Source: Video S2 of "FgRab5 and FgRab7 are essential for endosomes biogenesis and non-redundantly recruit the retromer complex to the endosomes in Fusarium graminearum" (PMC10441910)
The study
The authors use gene deletion mutants and laser confocal microscopy to ask how the Rab GTPases of the wheat head blight fungus F. graminearum relate to the retromer, a protein complex that sorts cargo from endosomes to the trans-Golgi network.

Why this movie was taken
It is one of a set of time-lapses of GFP-tagged retromer subunits in living hyphae of different strains. This one shows a hypha of the ΔFgrab7 deletion mutant, which lacks the Rab GTPase FgRab7. Green is FgVps17-GFP, a sorting nexin subunit of the retromer; only the green channel is seen. Single panel, with the hyphal tip at the right; by the paper's methods, a single focal plane unless noted otherwise. The printed clock runs from 0 to about 57 s over 29 frames, so about 2 s apart. Scale bar 10 µm. A companion movie shows the same protein without this deletion.

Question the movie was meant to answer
How is FgVps17-GFP distributed in the hypha when FgRab7 is absent, and does its distribution change over time?

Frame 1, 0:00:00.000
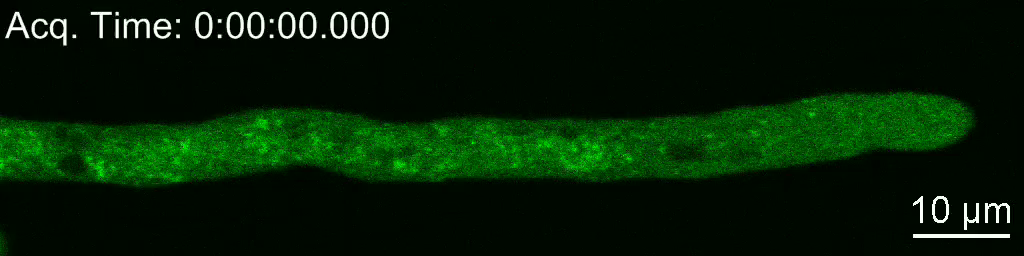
This hypha is a tip-growing cell that depends on membrane traffic, with secretory vesicles feeding the apex and endosomes and vacuoles sorting cargo behind it. Retromer helps spare receptors from vacuolar degradation: in yeast, a Vps35-Vps26-Vps29 trimer selects cargo, while a Vps5-Vps17 sorting nexin dimer binds PI3P and curves the endosomal membrane into carriers bound for the trans-Golgi network. Active Rab7 on late endosomes binds and recruits the trimer in yeast and animals, and also drives vacuole fusion. Because sorting nexins can contact lipid directly, it is an open question whether FgVps17 still finds endosomes without FgRab7. Membrane-bound FgVps17-GFP should form discrete, often motile puncta, whereas unbound protein should spread through the cytosol.

At the start, much of the FgVps17-GFP appears cytosolic: a haze fills the hypha and is almost even in the apical 15–20 µm. Farther back it also gathers in weak, ill-defined patches, so some may remain on membranes, though uneven exclusion by organelles could add to this mottling. Rounded compartments exclude the protein, including one about 2.5 µm wide with brighter patches beside it; these are probably vacuoles, though nuclei are possible without a marker. One frame cannot show whether the patches are stable or moving.

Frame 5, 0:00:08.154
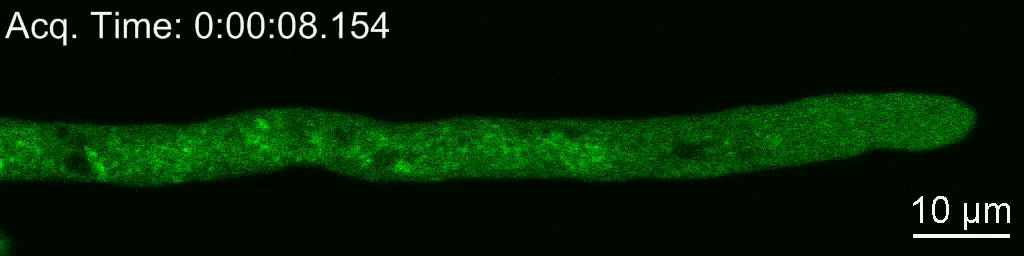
Most FgVps17-GFP stays cytosolic over these 8 s, but the patches behind the apex now look like real, slow structures. Several keep their places through successive time points while their outlines shift by about a micrometre or less. Some are brighter than the organelle-poor apical haze. Exclusion by organelles alone should not raise cytosol above that level, so part of the FgVps17 is probably held on membranes, although differences in focus or apical vesicle crowding could contribute.

None of the patches makes a clear long run. In other filamentous fungi, early endosomes travel along microtubules at about 2 µm/s, far enough to cross much of this field, though 2 s sampling in one plane could miss them.

A second protein-excluding compartment sharpens midway along the hypha by 2 s and persists beside a bright patch, probably drifting into focus. Patches next to such compartments would fit FgVps17 on or near vacuolar membranes, but this is unproven without a marker.

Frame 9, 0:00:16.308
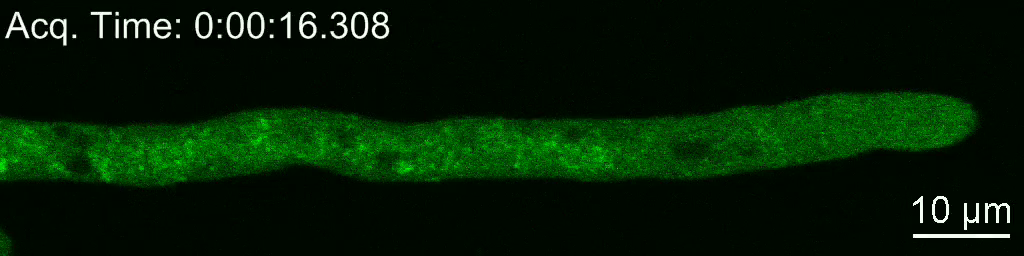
FgVps17-GFP stays split between a large cytosolic pool and slow patches behind the apex, with no shift toward either over this interval. The patch beside the midway compartment is present at every time point to 16 s. A freely diffusing protein would even out a micrometre-sized excess in well under a second, so lasting patches strengthen the case for retention on membranes, even if individual molecules exchange. That would fit some Rab7-independent binding, perhaps through PI3P, but the haze suggests binding is incomplete; whether this exceeds normal needs the companion strain.

The patches do not simply jostle. Since the start, the pattern of patches has crept about 0.4 µm tipward and the large rear compartment about 0.6 µm, while the lateral outline stayed put and the apex advanced about 0.4 µm. The cell is therefore growing at the tip, and its contents seem to move with it.

The elongated patch lining the rear compartment dims and thins, through reshaping, release of FgVps17 or drift out of the plane. A faint subapical speck at 10 s cannot be followed, so it is not evidence of endosome transport. The protein-excluding compartments change outline slightly, without a convincing fusion or division.

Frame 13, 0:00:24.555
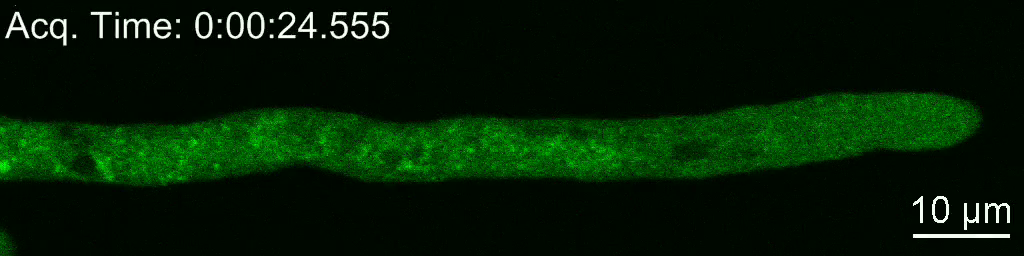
FgVps17 remains divided between cytosol and slow membrane-like patches, and the binding sites last. In the bend behind mid-hypha, FgVps17 has been concentrated at the same site since the start, first as a looser, elongated patch; by about 20 s it is compact and brighter, and by 24 s fainter again without disappearing. The patch beside the midway compartment narrows and looks broken at 22-24 s but also remains. Remodelling of a membrane could do this, but so could small movements in depth. An elongated patch is again clear along the large rear compartment, which makes lasting loss of FgVps17 there less likely and favours focus or reshaping for its earlier dimming. Still, no patch makes a directed run.

The apex advances another 0.3-0.4 µm while the outline behind it stays put, so the tip grows at roughly 2 µm per minute. Secretion therefore probably still supplies the tip without FgRab7. Patches and protein-excluding compartments again creep tipward by about 0.2-0.5 µm along most of the hypha. Because they move together and at about the pace of the tip, the cytoplasm seems to be carried along with growth. The apical cytoplasm stays evenly filled with FgVps17-GFP, so the growing apex gathers no visible sorting-nexin structures.

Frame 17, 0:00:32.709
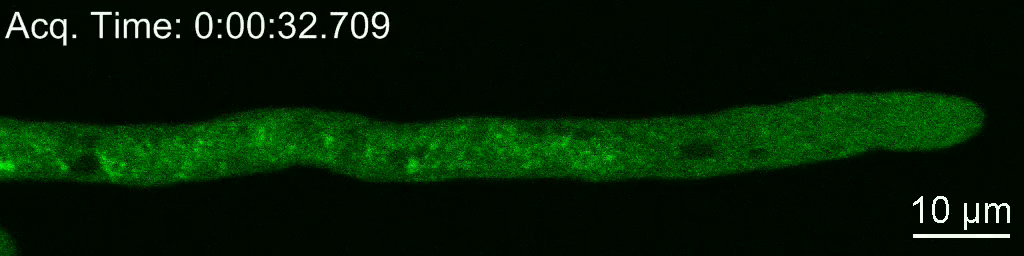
FgVps17 stays partitioned between cytosol and slow patches, and the binding sites keep persisting. In the bend behind mid-hypha, one patch can be followed at every time point, moving about half a micrometre or less and ending brighter. The patch beside the midway compartment is compact and bright again by 30-32 s. Its recovery favours a lasting membrane site that moves in and out of focus or changes shape, though renewed FgVps17 binding could look similar. A bright strip also keeps lining the tipward side of the large rear compartment, as expected if FgVps17 sits on or beside a vacuole.

The apex advances about 0.4 µm, consistent with continued growth. The contents behind it move a similar distance: the patches in the bend and midway, the strip with the tipward face of the rear compartment, and the elongated subapical compartment each shift about 0.3-0.7 µm tipward while the lateral outline is still. Organelles tens of micrometres apart moving together are better explained by flow or a shared cytoskeletal pull than by a motor on each one. In Trichoderma reesei, too, most early endosomes drift slowly tipward in growing hyphae, and this is read as turgor-driven cytoplasmic streaming (PMC12069525). No FgVps17 patch makes a directed run of its own.

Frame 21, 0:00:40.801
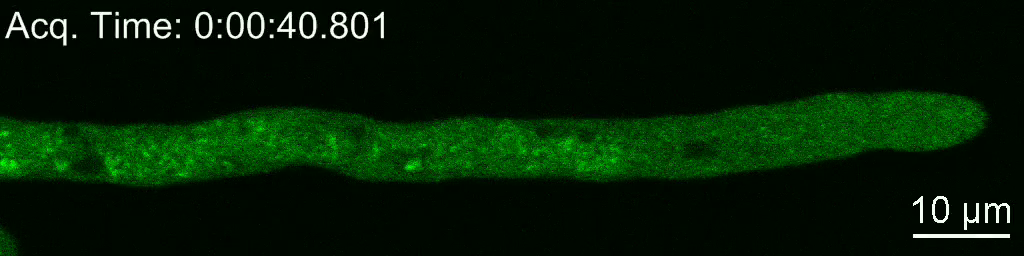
FgVps17 still divides between cytosol and slow membrane-like patches without FgRab7, and the two best-followed sites persist. The patch in the bend creeps about half a micrometre tipward, while the one beside the midway compartment stays nearly in place and looks broader by 38-40 s. Binding sites lasting this long fit FgVps17 held on slow endosomes or vacuole-associated membranes. Neither patch sets off on a run, and the apical cytoplasm remains even.

Small protein-excluding compartments stand out more sharply. One on the tipward shoulder of the bend, faintly visible early in the movie, is clear from about 34 s and dark by 40 s. Farther forward at the hyphal edge, one has been present since the start and a second beside it is now distinct. They more likely drift into the plane than form in seconds. Several small vacuoles would fit impaired fusion: in this fungus FgRab7 and its activator FgMon1 are needed for vacuole fusion, and vacuoles fragment without FgMon1 (PMC4674805). Their identity here is unproven.

The tipward creep continues but unevenly: the rear compartment and its strip advance about 0.5 µm, whereas the elongated subapical compartment barely moves. The apex advances about 0.2-0.3 µm, consistent with continued slow growth.

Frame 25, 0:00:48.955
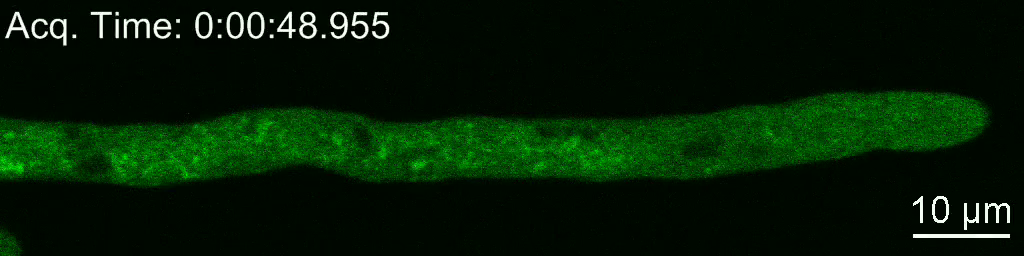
FgVps17 keeps the same split between cytosol and slow membrane-like patches, while the shared tipward creep of the organelles is now at its fastest. The large rear compartment and its strip, the patches in the bend and midway, the shoulder compartment and the patch beyond it all move about 0.4-0.8 µm, while the hyphal outline stays still and the apex gains only about 0.2 µm. Such shared motion fits cytoplasmic flow toward a growing tip, which turgor is thought to drive in other fungi, better than separate motors hauling each endosome, although shared cytoskeletal links could also produce it. Because the contents briefly outpace the apex, the flow is probably not a rigid column locked to the tip; it may be uneven across the hypha's depth, which one plane cannot show. Much of these patches' motion is therefore probably passive.

The shoulder compartment nearly disappears at about 43 s and returns by 45 s, supporting movement through the focal plane over new formation. The midway patch ends smaller but remains, so FgVps17 loss there is not established. The apical cytoplasm stays even.

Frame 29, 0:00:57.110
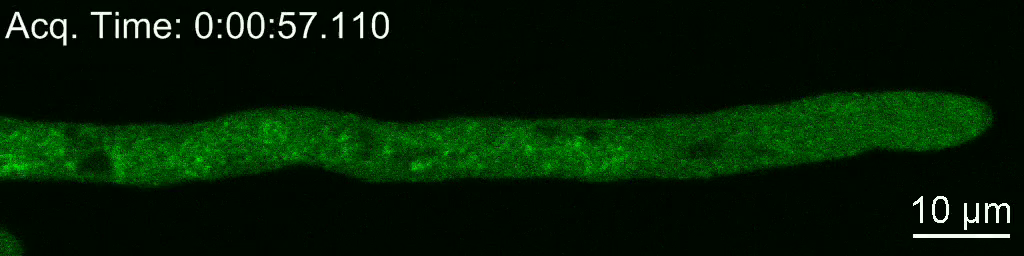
FgVps17 ends the minute as it began, split between a large cytosolic pool and slow membrane-like patches behind an even apex. The patch beside the midway compartment is clear again from 51 s at the same site, which argues against lasting FgVps17 release. FgVps17 also still lines the tipward side of the rear compartment, now sharper, in keeping with association on or near a vacuole. Farther back in the bend, a patch looks like a ring about 2 µm across at 51 and again at 57 s, but not clearly between; this would fit FgVps17 on the rim of a small round organelle passing through focus, though the signal is close to the noise.

The tipward creep slows but does not stop: most patches and compartments move about 0.2-0.4 µm, including the pair flanking the shoulder compartment, while the midway patch moves only about 0.1 µm. The drift thus varies in pace from place to place and moment to moment, yet it is shared along most of the hypha, which still favours flow with growth. The shoulder compartment pales by 57 s, probably leaving focus, and the apex advances about 0.3 µm.

Without FgRab7, some FgVps17 apparently still binds membranes, but no patch shows a directed run. Whether its diffuse pool and slow motion reflect lost FgRab7 function depends on the companion strain.

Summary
In yeast, the Vps5-Vps17 sorting nexin dimer binds PI3P and shapes endosomal carriers, while Rab7 recruits the cargo-selecting trimer and promotes vacuole fusion. In this ΔFgrab7 hypha, FgVps17-GFP stayed split from 0 to 57 s between a large cytosolic pool and micrometre-sized patches behind an even apical zone. The patches are probably membrane-bound, because a freely diffusing excess would disperse within a second. The midway patch and one in the bend were present throughout, changing shape and brightness, and another lined the tipward side of the large rear compartment, probably a vacuole. None made a directed run.

The apex advanced about 2 µm, so secretion still supports growth. Patches and protein-excluding compartments crept tipward together, about 2-2.5 µm along most of the hypha and about 1.5 µm for the subapical compartment, slowly at first and fastest at 41-49 s, while the lateral outline stayed still. The slight overall dimming, about 12%, is probably bleaching.

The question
Without FgRab7, FgVps17-GFP is largely diffuse, with weak, irregular patches behind the apex and few sharp puncta. This distribution does not change lastingly: patches reshape, fade and brighten, and creep slowly, but FgVps17 neither shifts between pools nor travels in long runs.

The companion hypha with FgRab7 looks different: FgVps17-GFP forms many small, sharp puncta over a dimmer haze, and these rearrange much faster. Patterns 2 s apart correlate at about 0.4 there against 0.7 here, and some puncta make short directed moves. FgRab7 therefore appears to be needed for FgVps17 to gather into normal, mobile puncta. In Magnaporthe oryzae, loss of the Rab7 homologue likewise only partly disrupts MoVps17 puncta (PMC7814966). The limits are one hypha per strain, one focal plane and possibly different imaging settings. FgVps17 is also more diffuse in the ΔFgrab5A and ΔFgrab5B movies, so the effect is not unique to FgRab7 and could be indirect.

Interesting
1. Internal organelles move tipward together at about 2-2.5 µm/min, close to the tip's 2 µm/min, while the wall stays still. This could be turgor-driven flow, as proposed in Trichoderma reesei (PMC12069525), or cytoskeletal coupling. I am confident of the movement, not the cause. Tracking organelles and inert particles during osmotic shifts, or with microtubule or actin inhibitors, would separate these.

2. A FgVps17-rich strip stays beside the tipward face of the rear compartment as both advance. It could be a vacuolar membrane domain or docked endosomes that cannot fuse. Confidence is moderate for the association and low for identity. FM4-64, a vacuole-lumen dye and a PI3P reporter, imaged in z-stacks, would test it.

3. FgVps17 probably retains some Rab7-independent binding, because patches persist amid the haze, whereas FgVps35-GFP in another ΔFgrab7 hypha is more nearly uniform. The sorting nexin may thus depend less on FgRab7 than the trimer does. Confidence is moderate. FRAP would measure exchange; a PX-domain mutant or PI3-kinase inhibition should disperse the patches if PI3P holds them, and imaging both proteins in the same cell would test the difference.

